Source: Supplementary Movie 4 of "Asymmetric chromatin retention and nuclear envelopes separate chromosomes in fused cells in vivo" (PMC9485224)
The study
In intact, dissected third-instar Drosophila larval brains, the authors use a 532 nm pulsed laser to make a small lesion between a neuroblast (large neural stem cell) and a neighbouring ganglion mother cell (GMC, smaller daughter cell). GMC chromatin can then enter the neuroblast, giving a hybrid cell. They ask how chromatin from the two origins behaves in division.

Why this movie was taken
It follows chromatin and microtubules together in a wild-type neuroblast-GMC hybrid by live spinning disc confocal imaging. His2A::GFP marks histone/chromatin; mCherry::Jupiter marks microtubules. Single view whose display changes: the first frame shows His2A-GFP alone in white, the last a merge with His2A-GFP cyan and mCherry-Jupiter white. An orange arrow is added in some frames; the paper uses orange for GMC-derived material. The printed clock (h:mm:ss) runs from 0 to 25:30 in the last frame; frames may be held or the sequence replayed. Scale bar 2 µm in the last frame. The exact moment of fusion is not stated.

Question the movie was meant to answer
How are microtubules organised in the hybrid cell, and how do they relate to chromatin of each origin?

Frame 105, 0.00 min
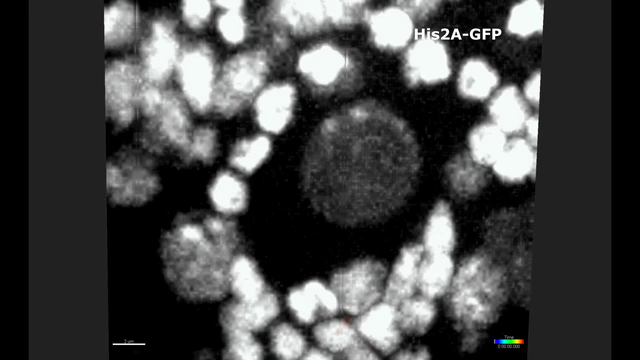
The large cell at the centre is probably the target neuroblast, a neural stem cell in interphase or at most very early prophase. Its histone signal fills a round nucleus about 5-6 µm across by the labelled 2 µm bar of the last frame, with a smooth edge, dim and finely grained, with only a few brighter patches at the rim near one pole. The bar drawn in this view would make it nearer 8 µm, so absolute sizes are approximate. No condensed chromosomes are visible, and the sharp boundary suggests an intact nuclear envelope. The histone-free zone around the nucleus is mostly its cytoplasm. The small bright nuclei packed around it probably belong to GMCs and their neuronal or glial neighbours; their chromatin is packed into far less volume, so His2A is more concentrated.

Normally, a neuroblast divides asymmetrically, renewing itself and budding off a small GMC, which usually divides once more into neurons or glia. Each cell builds its own spindle from its own centrosomes. Fusion puts GMC chromatin into neuroblast cytoplasm, so the experiment asks whether one set of microtubules handles both genomes or each gathers its own.

No GMC chromatin can be identified inside the neuroblast yet. One of the small nuclei flanking it may be the donor, but this frame cannot show whether the cells have already fused, and Jupiter, the microtubule marker, is not displayed.

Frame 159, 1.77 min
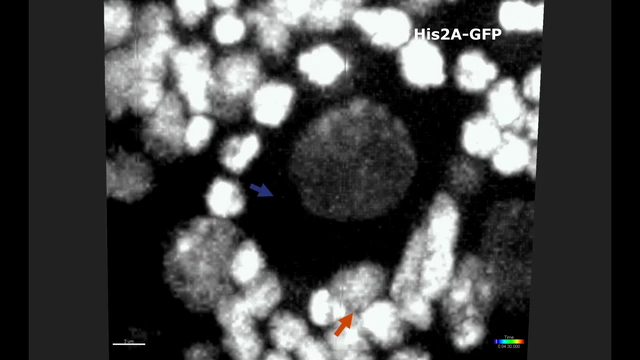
By the printed clock, 4.5 minutes have passed and both partner nuclei are still in interphase and separate. The orange arrow, which the movie's opening card assigns to GMC chromatin, now picks out the donor: a GMC nucleus about 2.5 µm across, pressed against the far edge of the neuroblast cytoplasm. Its His2A signal is dimmer and more even than in the compact nuclei beside it, as expected of a cycling progenitor with open chromatin rather than a differentiating neuron. The blue arrow, which the card assigns to neuroblast chromatin, is just appearing beside the large nucleus.

The neuroblast nucleus stays round and finely grained. Its rim patches fade, but neighbouring nuclei also change outline, so a slight shift of tissue or focus explains this better than decondensation. No chromosomes condense in either nucleus, and no chromatin crosses the gap between them.

The cells may already share cytoplasm: histone marks only chromatin, so an opened membrane would be invisible here. If they do, the two nuclei could now be exposed to the same cell-cycle regulators.

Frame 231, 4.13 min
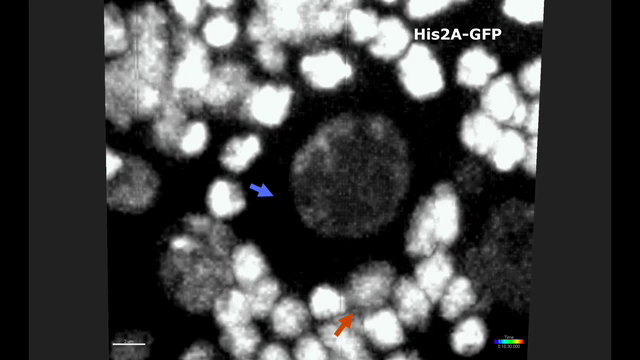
The neuroblast is probably starting to condense its chromosomes: by 10:30 on the clock, six minutes on, His2A is gathered into several coarser patches along the nuclear rim, while the interior is darker and less evenly grained. The patches sharpen mostly in the last part of the interval, fitting very early prophase, when condensing chromatin is held against the envelope. The nucleus still has a smooth, round boundary, so the envelope is probably intact. Similar patches came and went earlier, so a change of focal plane could still explain this.

The GMC nucleus stays separate, small and diffuse, with no clear condensation of its own. If the cells share cytoplasm, neuroblast mitotic kinases could push it into mitosis too, but nothing here shows that yet.

The neuroblast nucleus has moved roughly 1 µm toward the GMC, narrowing the gap between them. Microtubule forces could do this, but neighbouring nuclei also shift and Jupiter is not displayed, so tissue drift remains possible. No chromatin bridges the gap.

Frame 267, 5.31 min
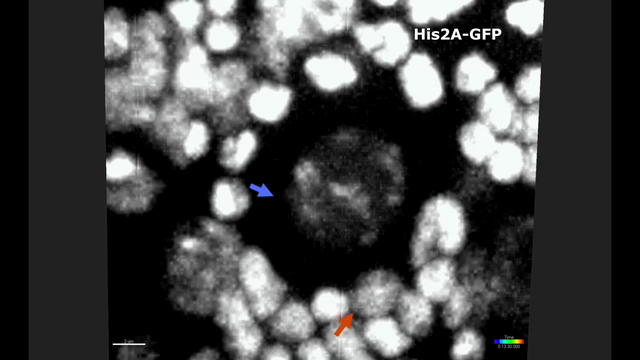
The neuroblast has now entered prophase and its chromosomes are condensing. By 13:30 on the clock, three minutes on, His2A has gathered into a thick strand across the middle of the nucleus and several lumps along its rim, with darker nucleoplasm between. The central strand starts as a small spot, lengthens and then thickens over successive time points, so the focal shift I allowed for earlier no longer explains the change well. Condensin and mitotic kinases such as Cdk1 probably drive the compaction. The chromatin still fills a round territory, so the nuclear envelope has probably not broken down, although its edge looks less continuous.

The GMC nucleus lags: it stays round and finely grained, without distinct chromosomes. In classic cell fusions, mitotic cytoplasm forces interphase chromatin to condense. Here mitotic activity may still be too low, the GMC nucleus may respond later, or the cytoplasms may not yet be mixed. The two genomes remain separate.

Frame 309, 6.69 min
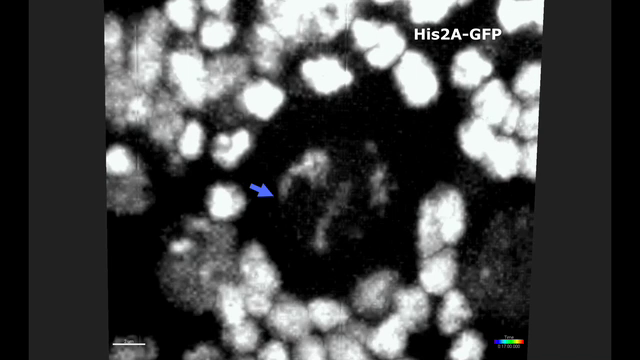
The neuroblast finishes prophase and probably begins to open its nuclear envelope, entering prometaphase at about 17:00 on the clock. For most of these three and a half minutes, its chromatin resolves into thicker, curved threads separated by clearing nucleoplasm, as expected while condensin compacts whole chromosomes. Then, within the last half-minute step, the faint His2A haze that outlined the round nucleus loses more than half its strength, leaving the threads with hardly any visible boundary. Unbound histone escaping into the cytoplasm through a newly permeable envelope would explain this abrupt drop. The tissue shifts slightly in the same step, but neighbouring nuclei keep their haze and brightness, so focus alone is a weaker explanation.

The GMC nucleus still looks round to slightly oval, finely grained and separate, with no distinct chromosomes. The two genomes are therefore out of step. Either mitotic kinases have not reached the GMC chromatin effectively, or its own envelope and cell-cycle state delay its response. Microtubules can now probably reach the neuroblast chromosomes, but Jupiter is not yet displayed.

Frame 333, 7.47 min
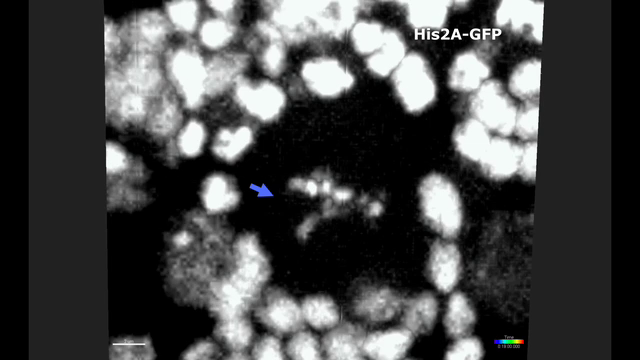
The neuroblast is in prometaphase, and its chromosomes are probably being captured by spindle microtubules and drawn toward the cell equator. Over two minutes of the printed clock, its curved threads first become thinner and sharper while staying apart, consistent with continuing condensation. In the last half-minute step, most of them come together in an irregular, brighter band across the cell centre. Kinetochore capture and motor-driven congression could move them this fast, although a focal change may add to the jump. One arm still trails toward the GMC side, so this is not yet a metaphase plate.

The last of the nuclear haze fades by about 18:00, so unbound histone probably takes a minute or so to drain through the opened envelope.

The GMC nucleus remains separate and uncondensed. Its outline is becoming fuzzier and dimmer, which could mean early envelope changes or simply drift out of focus. No GMC chromatin visibly joins the neuroblast chromosomes, and their spindle remains inferred because Jupiter is not shown.

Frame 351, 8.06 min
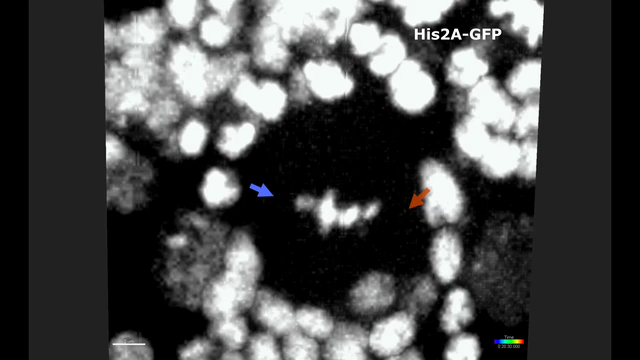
The neuroblast is in late prometaphase, gathering its chromosomes into a compact metaphase-like plate. Over a minute and a half of printed clock, the trailing arm shortens into the main mass, and the separate piece at the plate's arrow-marked end closes most of its gap. Kinetochore microtubules and chromokinesins probably drive this congression, though Jupiter is still hidden. The plate remains uneven, and its whole mass settles by roughly half a micrometre, which could be spindle movement or drift.

The orange arrow returns, now aimed at clear cytoplasm beside this end of the plate. It stands for GMC chromatin, but no His2A lies at its tip yet. The nearest piece, at the plate's end, is one of the threads that condensed inside the neuroblast nucleus, so it is neuroblast chromatin; a very faint smudge just beneath it cannot be assigned.

The GMC nucleus can be followed without a break from the place the arrow marked earlier. It stays round, uncondensed and outside the plate, with a sharper outline again, so its earlier fuzziness was probably focus. The two genomes still look out of step.

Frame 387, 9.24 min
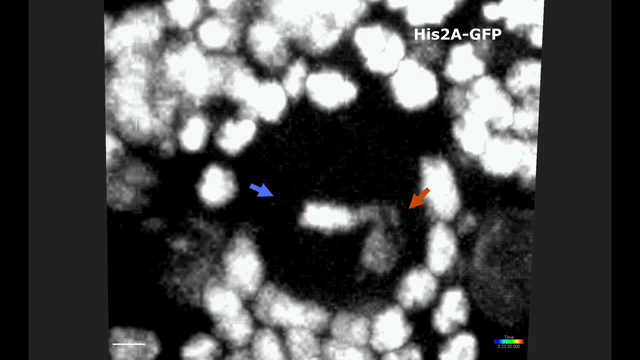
The neuroblast has reached metaphase, and the GMC chromatin is moving through its cytoplasm toward the plate. Over three minutes of printed clock, the neuroblast chromosomes pack into a short, dense bar, as expected when kinetochores are under balanced spindle tension, and no chromatids separate yet. Meanwhile the GMC nucleus leaves the cell's basal edge, moves somewhat under 2 µm toward the plate and stretches. In the last minute it pushes out a narrow lobe that comes up against a fainter arm of chromatin at the plate's orange-arrow end. The plate barely moves, so drift alone does not explain this, although overlap in depth could mimic contact.

The faint arm develops from the end piece of the neuroblast plate, which dims and lengthens from 22:30, before the lobe reaches it; it is therefore probably neuroblast chromatin, perhaps tilting out of focus. The GMC His2A stays diffuse, so the genomes still look out of step. Dynein pulling on the nucleus along microtubules could draw it in, as could cytoplasmic flow through the fusion opening; without Jupiter displayed, I cannot tell which.

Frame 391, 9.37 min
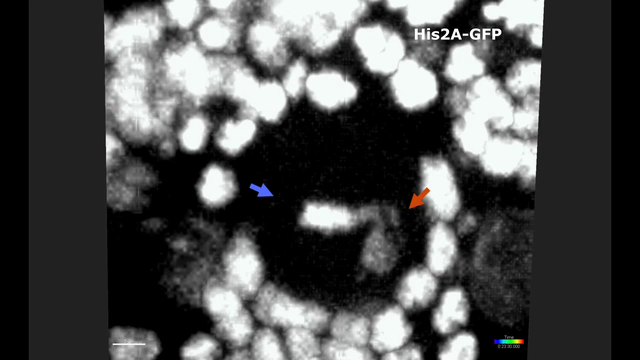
The hybrid cell has not moved on: the printed clock stays at 23:30 and the chromatin is identical, so this is a held time point. It cannot tell us whether the neuroblast is delayed in metaphase or whether the chromatin contact is stable.

The authors' orange arrow, which stands for GMC chromatin, points at the outer end of the faint bridge beside the dense neuroblast plate. That outer part continues from the lobe of the GMC nucleus below, whereas the inner part continues from the end piece of the neuroblast plate. The bridge is therefore probably two pieces of different origin meeting or overlapping, although His2A cannot mark the border between them. Their weaker signal than the plate's fits less condensed GMC chromatin on one side and possibly a piece partly out of focus on the other. Whether the GMC chromatin is attached to the neuroblast's spindle or has microtubules of its own remains open, because Jupiter is still not displayed.

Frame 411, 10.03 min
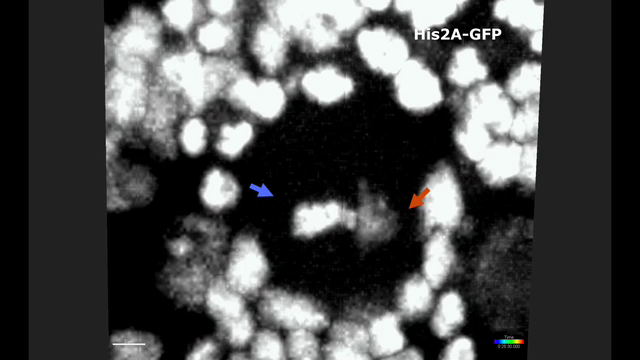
The hybrid cell draws the GMC chromatin level with the neuroblast's metaphase plate while keeping it a distinct mass. Over two minutes of printed clock, the dim body rises about 1.5 µm and settles against the plate's end. The faint arm of the plate meanwhile thickens, brightens and shortens back toward the plate, leaving a short, bright link between the two masses; because it began as the plate's end piece, the link is probably neuroblast chromatin. The orange arrow now faces the dim body, which is the GMC chromatin.

The body loses its smooth, round outline and extends a thin strand roughly along the expected spindle axis. Microtubules pulling on chromatin through a weakened envelope could do this, either from the neuroblast spindle or from a separate GMC array; Jupiter is needed to decide. Simple flow or a pushed nucleus would less readily produce such a strand.

The GMC His2A stays diffuse, so condensation still appears to lag despite close contact with mitotic cytoplasm. The neuroblast plate tilts, then looks shorter and thicker, but no chromatids separate, so anaphase is not established by 25:30.

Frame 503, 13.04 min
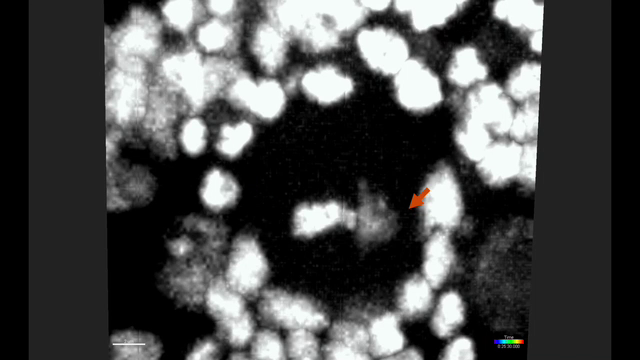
The hybrid cell has not advanced: the printed clock stays at 25:30, and the dense neuroblast plate, the diffuse mass beside it and the short link between them are identical throughout, so this is one held time point. It says nothing about how long the cell stays in metaphase or whether the link between the two chromatin masses lasts.

The orange arrow still faces the diffuse mass, and the opening card gives that arrow to GMC chromatin and the blue one, now faded out, to neuroblast chromatin. The authors therefore read the dense plate as neuroblast and the diffuse mass as GMC chromatin, lying side by side without visibly mixing. The thin strand from the GMC mass still suggests a pull along the spindle axis, but His2A cannot show what pulls it. Jupiter would show whether one spindle spans both masses or the GMC chromatin has its own microtubule array.

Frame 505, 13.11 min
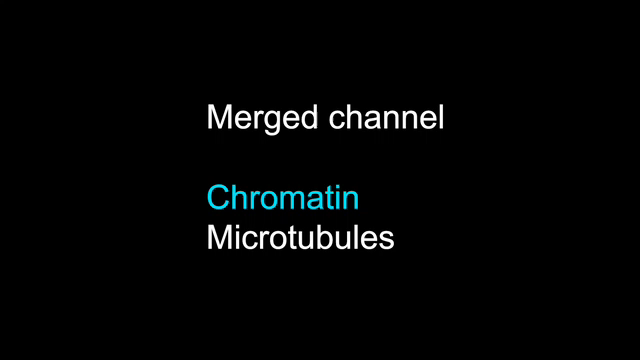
The hybrid cell is not shown here: a title card replaces it and announces a merged view of chromatin and microtubules, so nothing new can be said about its division. The last state seen remains the dense neuroblast plate beside the diffuse GMC mass at 25:30.

If the same sequence is replayed, Jupiter can test what I have so far only inferred. Microtubules entering the neuroblast's nuclear territory would support envelope opening around 17:00, and a bipolar spindle around the plate would confirm metaphase. For the GMC chromatin, a separate focused array, probably from its own centrosomes, would mean each genome gathers its own microtubules. Fibres running from the neuroblast's poles to both masses would instead mean one shared spindle. If microtubules skirt the GMC mass without entering it, its envelope is probably still largely intact, which could help explain its diffuse chromatin.

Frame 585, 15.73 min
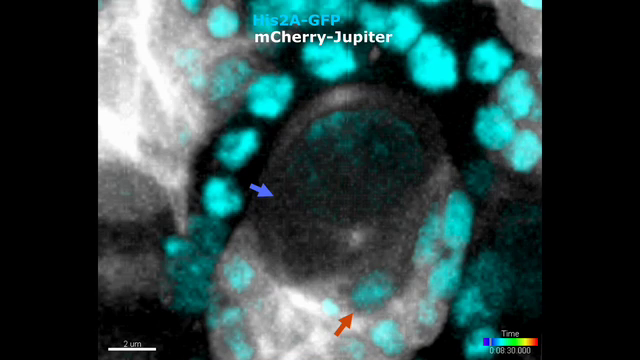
The replay returns to 8:30, before mitosis, and Jupiter now shows how the neuroblast's microtubules are arranged. The nucleus is still diffuse and no fibres cross it; Jupiter is about 40% weaker inside it than in the cytoplasm, fitting an intact envelope. Jupiter gathers in a crescent between the nucleus and the cortex farthest from the GMC, probably microtubules from the apical centrosome, which stays active through interphase in other fly neuroblasts while its sibling is silent until mitosis (PMC7433902). A separate small focus lies between the nucleus and the GMC. It could be the neuroblast's second centrosome maturing for mitosis or one brought in by the GMC; only its later behaviour can tell.

The GMC nucleus sits where the neuroblast's Jupiter-poor cytoplasm meets the Jupiter-rich neighbouring cells, with no clear boundary on the neuroblast side. The cytoplasms may already connect, though overlap in depth could hide a membrane. No distinct aster surrounds the nucleus.

By this view's labelled scale bar the neuroblast nucleus is about 5-6 µm across and the GMC nucleus about 2-2.5 µm, its dim rim included. The tissue appears at nearly the same magnification as in the histone view, yet that view's bar is about a third shorter, so distances here are approximate.

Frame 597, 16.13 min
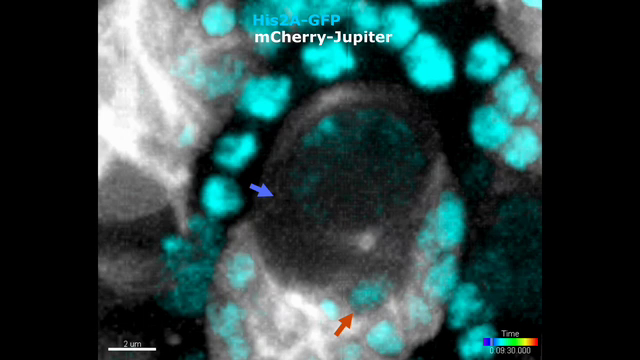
The neuroblast is probably maturing a second centrosome on the side of its nucleus facing the GMC, ahead of mitosis. Over one minute of printed clock, the small Jupiter focus first spreads into a shallow cup along the nuclear edge, then becomes a brighter, rounder spot with faint wings still hugging that edge. Recruitment of pericentriolar material and γ-tubulin would raise microtubule nucleation this way, although a shift in focal plane could add to the brightening.

The focus lies almost opposite the apical Jupiter crescent, which persists, and stays about 2 µm from the GMC nucleus without trailing fibres to it. This favours the neuroblast's own basal centrosome over one brought in by the GMC, but does not exclude the latter.

The neuroblast chromatin remains diffuse apart from patches at the apical rim, and no Jupiter fibres cross the nucleus, so microtubule reorganisation appears to precede clear condensation. The GMC nucleus shifts only with its neighbours and still has no distinct aster.

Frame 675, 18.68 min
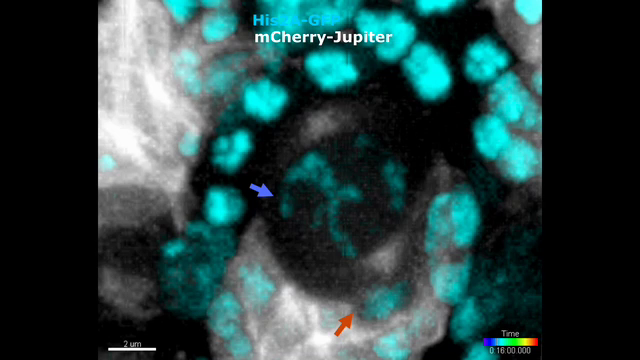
The neuroblast proceeds through prophase, building two opposed centrosomal asters while its chromosomes condense inside a nucleus that still excludes microtubules. Between 9:30 and 11:30 on the clock, the apical Jupiter crescent gathers into a compact patch and the basal focus broadens into a wedge against the nucleus. Chromatin then coarsens and, from about 12:30, resolves into curved threads that thicken by 16:00. Centrosome maturation therefore leads visible condensation, probably through Polo and Aurora A recruiting γ-tubulin.

The two asters remain about 6 µm apart across the nucleus, already marking a probable spindle axis. No Jupiter fibres run among the threads, which supports a largely intact envelope and fits its opening near 17:00.

The basal aster lies between the two nuclei, within 2 µm of the GMC nucleus, well placed to contact its chromatin later. For now the GMC nucleus stays diffuse, with no distinct aster of its own. The basal aster's persistence opposite the apical one strengthens the case that it is the neuroblast's second centrosome.

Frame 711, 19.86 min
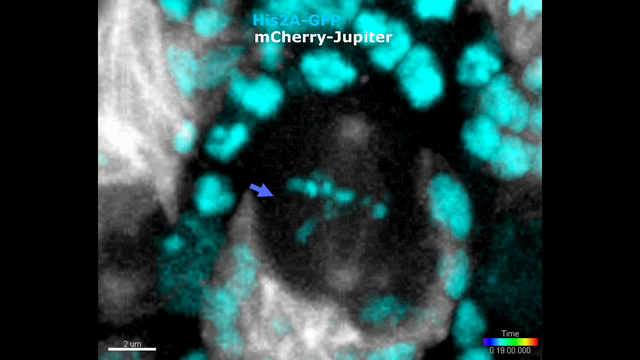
The neuroblast passes from prophase into prometaphase and turns its two asters into the poles of a bipolar spindle. Between 16:00 and 17:00 on the clock, Jupiter stays mostly at the poles, but its diffuse signal in the nuclear territory rises to the level of the surrounding cytoplasm, where before it was about half. That matches the loss of the histone haze and places envelope opening at about 16:30-17:30. The asters then become rounder, and by 18:30-19:00 Jupiter-labelled fibres extend from both into the former nuclear territory, flanking the chromosomes. Spindle fibres therefore appear one to two minutes after the envelope opens. The condensed threads shorten separately, then most form a ragged band between the poles in the last step, as expected if kinetochores are being captured, though refocusing may contribute.

The pole-to-pole axis rotates by roughly 30° while its length stays near 6 µm, probably through cortical dynein pulling on astral microtubules, although focus could contribute.

The GMC chromatin fluctuates in shape but stays diffuse at the basal cell edge, about 2 µm from the pole. A very faint Jupiter spot now lies between them, possibly a GMC-associated array or part of the basal aster. No fibres clearly reach this chromatin, so spindle assembly so far serves only the neuroblast genome.

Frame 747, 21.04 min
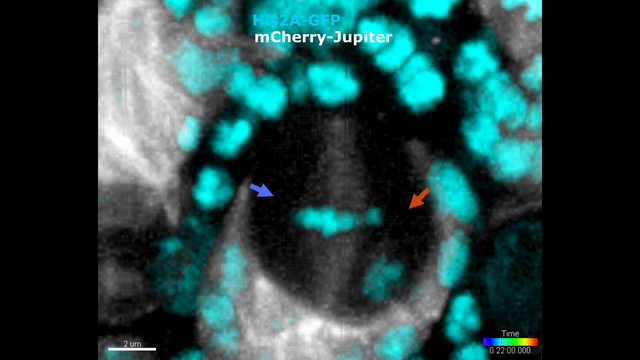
The hybrid cell completes a bipolar spindle around the neuroblast chromosomes, which reach a metaphase-like plate by 22:00. Jupiter spreads out of the compact apical aster into a long cone of fibres ending on the plate, while a narrower half-spindle runs to the basal cortex; trailing arms and the separate end piece are drawn in. Kinetochore capture probably drives this. The plate moves about 1 µm basally, with the poles now roughly 7 µm apart, probably through spindle growth and cortical pulling, though the basal pole is poorly resolved and tissue drift contributes.

The end piece comes from the neuroblast's own threads; the orange arrow points to space beside it.

The GMC chromatin moves about 1 µm inward and becomes irregular in outline, yet stays diffuse beside the basal half-spindle. By 22:00 it lies inside the neuroblast's outline with Jupiter-poor cytoplasm around it, so the two cells' cytoplasms have probably joined. At 22:00 a faint Jupiter patch also appears against the side of the GMC chromatin that faces the plate, where there was none half a minute earlier. No fibres link it to the main spindle, and no aster is resolved. This could be the start of a microtubule array at the GMC chromatin, or a slight focal change; flow or sparse microtubules could explain the movement.

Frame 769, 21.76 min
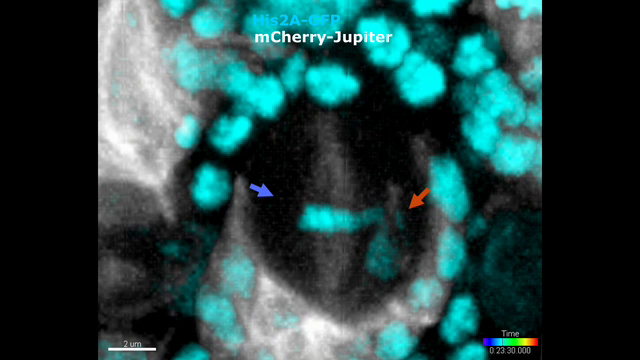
The GMC chromatin in the hybrid cell now has its own local microtubule array, apart from the neuroblast spindle. The faint Jupiter patch on its plate-facing side persists at 22:30 and by 23:00 lengthens into an oblique streak, almost 2 µm long, leaning from the GMC chromatin toward the space beside the plate's arrow-marked end. By 23:30 the streak runs roughly parallel to the main spindle, about 2.5 µm from its axis. No fibres visibly link the two. This weakens the single-shared-spindle model, though neither end of the streak resolves as a pole. The GMC's centrosomes or nucleation around its chromatin could build it; because it strengthens over several time points, a sudden change of focus explains it less well.

The GMC chromatin moves about 1 µm toward the plate, following the streak, with a narrow lobe and faint His2A along it. Microtubule pulling now looks likelier than flow, and the chromatin's envelope may be opening.

The neuroblast plate keeps its bipolar spindle and shows no anaphase. The GMC lobe that seemed in the histone view to meet the plate's arm lies along this array, so chromatin contact there is uncertain.

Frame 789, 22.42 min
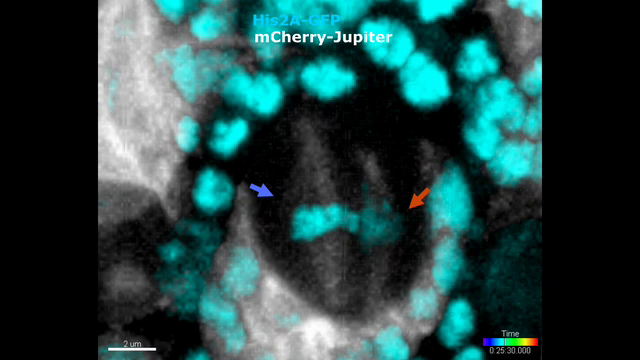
The hybrid cell now gathers its two genomes on side-by-side microtubule arrays, aligned at roughly the same level. From 23:30 to 25:30 on the clock, the apical end of the GMC streak extends about 1.4 µm, becoming a narrow half-spindle roughly 2.5 µm from the neuroblast's and ending at the GMC chromatin. That chromatin moves apically by about 1.5 µm, joining the plate's end by 24:00-24:30 and then broadening beside it.

Faint Jupiter signal also continues basally from about 24:00, so the small array is probably a second bipolar spindle, although its basal pole is unresolved. Kinetochore capture and chromokinesins could draw the GMC chromatin to the array's middle. The thin His2A strand lies along its apical fibres, favouring microtubule pulling through an opened envelope over flow.

Both arrays tilt similarly, perhaps through shared cortical cues or linking fibres. The chromatin masses touch but remain distinguishable, the GMC's still dimmer and looser. No anaphase is visible eight to nine minutes after the neuroblast's envelope opened; an unfused neuroblast filmed in the same study needs about seven. Late-attaching GMC chromosomes could be holding the checkpoint, but one cell of each cannot show a delay. Whether the two genomes segregate separately remains unanswered.

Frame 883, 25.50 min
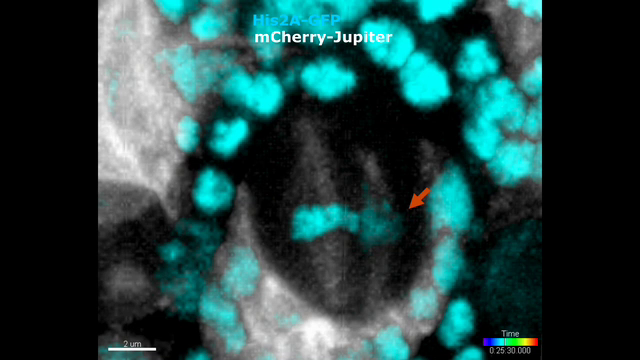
The hybrid cell has not advanced: the clock stays at 25:30 and both chromatin masses and their Jupiter fibres are unchanged, so this hold says nothing about how long metaphase lasts.

The final state best fits each genome having its own microtubules. Fibres above and below the dense plate form the neuroblast's bipolar spindle, while a thinner, roughly parallel array flanks the dimmer GMC chromatin. The apical ends stay about 2.5 µm apart with no visible fibres joining them. The GMC's own centrosomes probably organise the second array, although chromatin-driven nucleation remains possible. Its faint basal half leaves its bipolarity less certain.

The two masses touch end to end without visibly mixing, probably because separate arrays hold them apart. That arrangement could let the two genomes segregate in parallel, but the movie ends before anaphase and cannot test it.

